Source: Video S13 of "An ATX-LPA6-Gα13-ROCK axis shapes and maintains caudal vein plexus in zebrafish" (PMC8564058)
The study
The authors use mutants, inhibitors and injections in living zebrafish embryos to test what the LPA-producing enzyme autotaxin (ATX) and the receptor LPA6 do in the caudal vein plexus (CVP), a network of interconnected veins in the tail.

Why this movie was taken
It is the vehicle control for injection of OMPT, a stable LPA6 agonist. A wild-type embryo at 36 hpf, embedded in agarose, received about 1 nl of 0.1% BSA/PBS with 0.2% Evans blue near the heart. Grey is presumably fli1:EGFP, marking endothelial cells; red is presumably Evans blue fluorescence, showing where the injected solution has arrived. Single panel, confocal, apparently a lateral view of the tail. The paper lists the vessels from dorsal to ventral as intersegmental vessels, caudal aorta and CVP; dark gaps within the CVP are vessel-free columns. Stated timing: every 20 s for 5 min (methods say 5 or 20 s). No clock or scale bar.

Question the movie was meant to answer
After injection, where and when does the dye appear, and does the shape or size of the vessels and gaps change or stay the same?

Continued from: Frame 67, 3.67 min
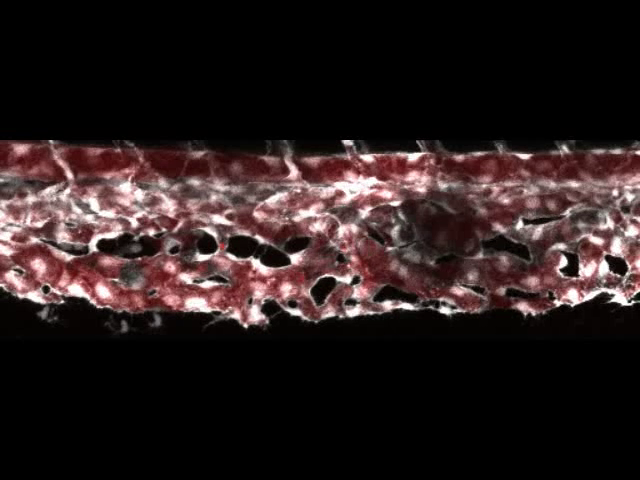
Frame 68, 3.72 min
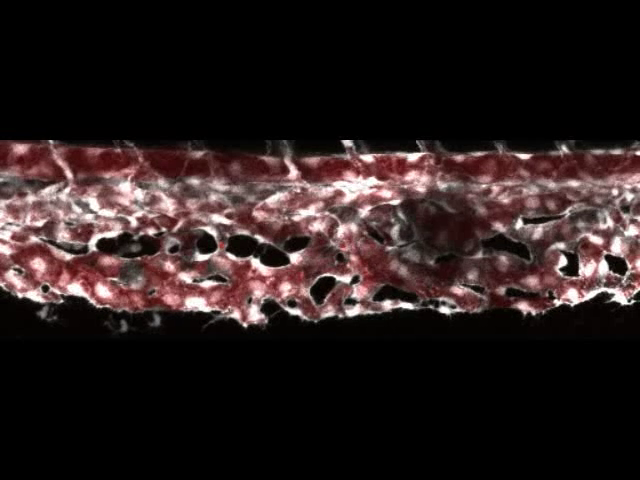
The tail circulation stays near its mixed state, with no clear net filling or washout. A subtle refresh, expected on the 20 s schedule, leaves Evans blue at nearly the same level in the caudal aorta and CVP. In the ventral vein below the central columns, a few pale rounded bodies change slightly in outline, which could be blood cells shifting or a small change in focus.

The compact dye spot remains in its endothelial bridge and looks slightly dimmer. Across several acquisitions it has been held without growing, so lodged dye or a finished uptake event fits better than continuing accumulation.

The plexus and aorta hold their depth, while the dorsal slit and the adjacent tail-end column open a little further, so the earlier closure of these gaps continues to ease. Even the fine endothelial strand crossing one column and the thin process at the ventral margin persist. Marked contraction should deform such delicate links, so vehicle causes no visible contraction in this step, and the dye-free columns show no obvious leak.

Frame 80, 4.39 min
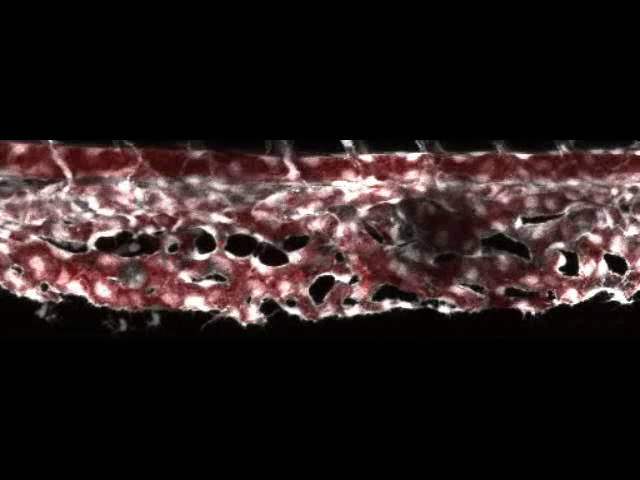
Plasma dye stays near its mixed level while blood flow continues to rearrange it locally. Two new acquisitions fall in this interval. Evans blue remains broadly even in the caudal aorta, but small dye-rich patches appear in the mid-tail ventral vein and persist in altered form in the second image, probably passing plasma or aggregates.

The compact spot in the endothelial bridge keeps its place but fades further, so it may be slowly dispersing or leaving the focal plane. This weakens uptake by a scavenger cell, which should retain dye more steadily, though bleaching or quenching could also dim it.

The smallest ventral columns, including the round trunkward one, look slightly smaller and less dark, and the dorsal slit is a little thinner. The large columns keep their outlines, and the rounded body in the trunkward vein sharpens again, so a slight focus shift explains this better than contraction. Vehicle still causes no general narrowing and no obvious leak of dye into the columns.

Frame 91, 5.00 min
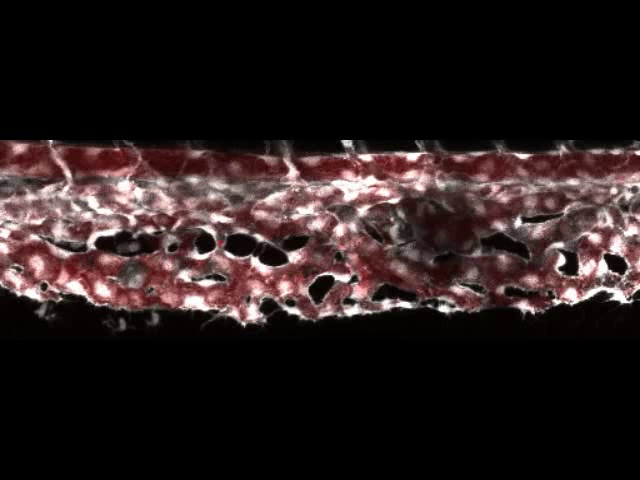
The tail circulation ends the recording near its mixed state, still carrying dye through a largely unchanged plexus. One refresh is evident in this interval. Evans blue stays even in the caudal aorta and falls slightly in parts of the ventral CVP, where the mid-tail dye-rich patch breaks into faint specks, as moving plasma would do.

The compact spot is still held in its endothelial bridge without clear further loss, so steady dispersal is less likely than I suggested; uptake and lodging remain unresolved. The dye-poor rounded body in the trunkward vein also holds its place. It first stood out at 1.39 min where dye had earlier run freely, so it is more likely a lodged cell or clump than a tissue pillar. In the column above it, a second rounded body becomes more distinct beside the first, perhaps a neighbouring cell shifting or coming into focus.

The plexus ends within about 4% of its starting depth, after flattening by about 9% and recovering. The dorsal slit and tail-end columns ease no further and remain clearly smaller than at baseline. Over 5 min, vehicle carries dye through most of the plexus within the first minute without obvious leak, but with a transient change in vessel depth.

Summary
The caudal aorta carries blood tailward and the CVP, a mesh of connected veins around vessel-free columns, returns it. At 0.00 min no Evans blue was evident. By the first image after baseline, dye filled the aorta and ventral CVP, strongest at the presumed trunk end of both. By about 0.4 min it had spread into the dorsal and tail-end channels. Dye fell almost everywhere by 0.72 min, and at 1.06 min it lingered as a mid-tail ventral patch and compact spots. Over the same images the plexus flattened and the aorta deepened.

A second rise, probably recirculation or continued release, filled the aorta from 1.39 min and the ventral veins further by 1.72 min. From about 2 min the dye stayed broadly uniform with local rearrangement, as expected once plasma has mixed, and the plexus regained its depth. One spot lodged for about 20 s and vanished by 2.06 min; another, first seen at 2.39 min, was held in a bridge between two columns to the end. The endothelial framework persisted throughout. The 91 displayed frames hold 16 acquisitions, so changes are resolved only to about 20 s.

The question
Dye arrival is answered clearly at 20 s resolution. It was absent at 0.00 min, present in the aorta and ventral CVP in the next acquisition, and in most of the plexus before 1 min. Its exact route and speed are unseen.

Shape was not constant, although nothing collapsed. The CVP became about 9% shallower by 0.72 min, its ventral vein about 15%, then recovered to within about 3% by 2.06 min. In the companion movie, most likely the OMPT injection, the plexus loses about 20–27% of its depth and does not recover, so the vehicle change is smaller and transient. The large trunkward columns mostly kept their outlines. The tail-end gaps did not: the dorsal slit fell to about 40% of its height by 2.06 min and ended near half, and neighbouring columns lost about 30–45% of their area before partly reopening. A shrinking gap is not itself evidence of vasoconstriction, which should narrow the lumens. No obvious dye leak was seen. This is one embryo.

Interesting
1. As the plexus flattened, the aorta deepened by roughly 10–15%, was deepest around 1.4–1.7 min and returned to baseline by about 3.4 min. Injected volume may have distended the artery while venous filling fell; tilt of the tail could contribute. The change in shape is fairly certain, the cause is not. Z-stacks with heart-rate and flow recording, in mock-punctured embryos and with graded volumes, would test this.

2. A compact dye spot stays in the endothelial bridge from 2.39 min, after an earlier spot washed away. It could be uptake by a scavenger endothelial cell or macrophage, or a lodged aggregate. Retention is fairly certain, the cause is not. Longer imaging with macrophage and stabilin reporters, and filtered dye, would separate them.

3. Pale rounded cells sit within the trunkward columns, one beside a second body that is distinct by 5.00 min. A larger dye-poor body also appears in the ventral vein below at 1.39 min and stays. The first may be macrophages or blood progenitors in the tissue, the last a lodged cell or clump. Their presence is moderately certain, their identity a guess. Z-stacks with mpeg1, cmyb and gata1 reporters would identify them.

